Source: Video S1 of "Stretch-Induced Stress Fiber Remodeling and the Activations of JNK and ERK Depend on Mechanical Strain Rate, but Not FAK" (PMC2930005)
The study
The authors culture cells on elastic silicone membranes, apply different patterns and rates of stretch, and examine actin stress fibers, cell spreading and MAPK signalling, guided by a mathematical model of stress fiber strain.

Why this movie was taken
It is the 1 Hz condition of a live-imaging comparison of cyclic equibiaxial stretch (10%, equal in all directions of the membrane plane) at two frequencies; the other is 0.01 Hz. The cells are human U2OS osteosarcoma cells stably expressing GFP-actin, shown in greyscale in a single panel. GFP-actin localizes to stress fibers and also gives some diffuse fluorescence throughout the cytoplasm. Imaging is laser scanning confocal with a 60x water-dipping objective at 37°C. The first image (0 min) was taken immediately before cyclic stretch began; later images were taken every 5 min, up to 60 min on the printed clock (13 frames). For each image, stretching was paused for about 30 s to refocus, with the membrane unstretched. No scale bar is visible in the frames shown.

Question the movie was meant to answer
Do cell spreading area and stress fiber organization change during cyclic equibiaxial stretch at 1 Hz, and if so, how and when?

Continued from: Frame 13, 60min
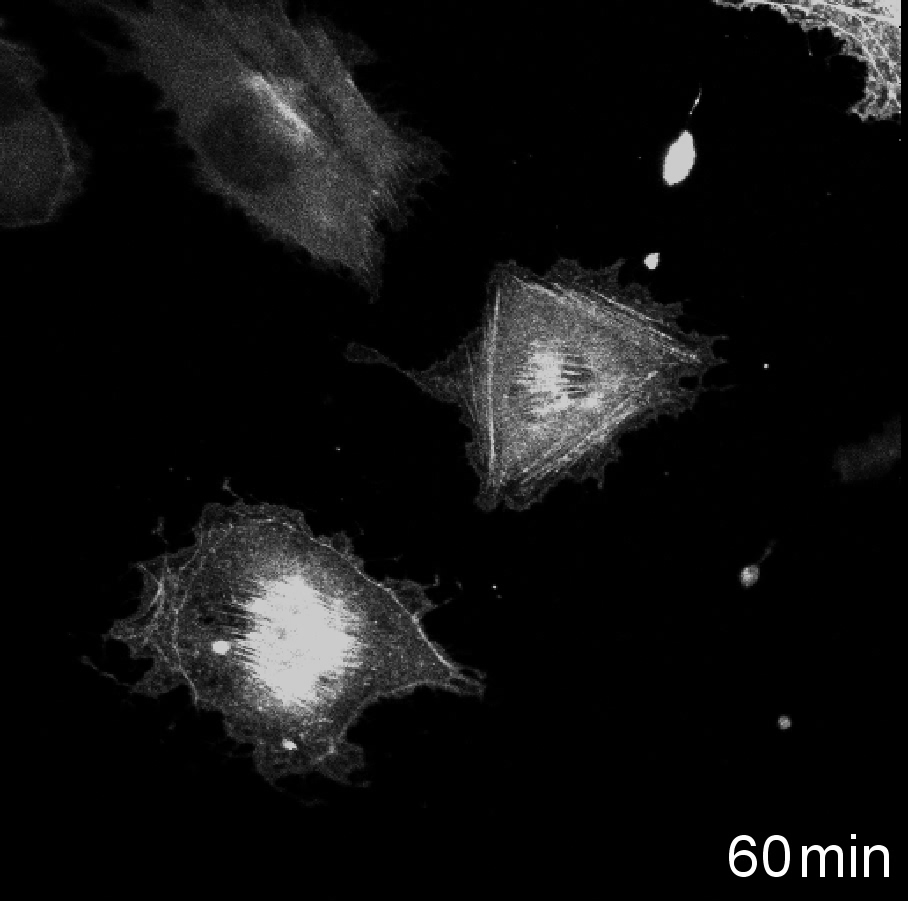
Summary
U2OS cells set their spread area by balancing protrusion against myosin tension in stress fibers anchored at adhesions. At 0 min, the two bright cells had thick bundles and continuous thin margins. By 5 min of 1 Hz stretch, these margins had pulled back to fringes of probable retraction fibers, costing each cell about 15% of its area, while the main corners held. The dim neighbour's margin withdrew too. Rapid stretch probably raised tension faster than fibers could relax, though torn lamellae could also contribute. In earlier endothelial work, a model had fibers self-adjusting to slow stretch but disassembling faster when stretch outpaced that adjustment [PMC2656616].

From 10 to 50 min, the bright cells lost area only slowly while fibers changed along existing directions. The angular cell's process-facing bundle faded early, then was straight and distinct again by 35 min. The lower cell's several flank bundles reduced to nearly a single line, and its fine mesh thinned. The cell at the field's corner behaved differently, withdrawing its visible margin until about 50 min. GFP-actin over the nuclei rose early and stayed high in both bright cells. From 45 to 60 min, thin lamella refilled parts of the bright cells' fringe, a local, partial recovery.

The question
The movie answers partly. Spread area changes early: the bright cells fall to about 85% of their starting area by 5 min, drift to about three quarters by 50 min, and regain only a few percent by 60 min. The corner cell, only partly in view, retracts for most of the hour, so timing varies between cells. Stress fiber organization also changes, but less clearly. Fibers keep their main directions, consistent with equibiaxial strain; the angular cell retains or recovers its bundles by 60 min, while the lower cell loses much of its flank array. Focus shifts prevent firm claims about fiber assembly or loss. In the companion 0.01 Hz movie, the one fully visible cell keeps its area within about 4%, keeps its continuous margins and retains a dark nuclear region. That supports a frequency effect, but with so few cells and no unstretched control it does not establish one.

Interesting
1. Cells diverge under the same stretch: the angular cell keeps three sides of bundles, the lower cell does not, and the corner cell goes on retracting long after the others slow. Starting tension or adhesion strength may set fiber survival and how long retraction lasts. Confidence is moderate that they diverge, low about the cause. Test with z-stacks, paxillin labelling and traction measurements across many cells.

2. The angular cell's process-facing bundle fades and returns along nearly the same line (0, 20 and 35 min). It faded by 5 min while other peripheral fibers were sharper, which makes defocus a weaker explanation, though not excluded. Persistent adhesions could template rebuilding. Confidence is low to moderate. Test by imaging zyxin and paxillin with the actin in z-stacks, and by photobleaching the bundle to measure turnover.

3. The share of GFP-actin over the nucleus rises by about half in the angular cell and about three quarters in the lower cell, and persists through changes in focus and brightness. Fringing streaks recur in the same places, so they are probably fibers. Force can trigger a perinuclear actin rim through calcium and the formin INF2, but in some cells that rim lasts only 1–5 min [PMC12868199]; in stretched dermal fibroblasts, perinuclear actin also rises within minutes through calcium release [PMC12850466]. The persistence here could instead reflect thickening of the cell centre or fibers above the nucleus, and saturation limits the measurement. Confidence is moderate that it lasts, low about the cause. Test with unsaturated z-stacks, a volume marker, calcium imaging and INF2 knockdown.

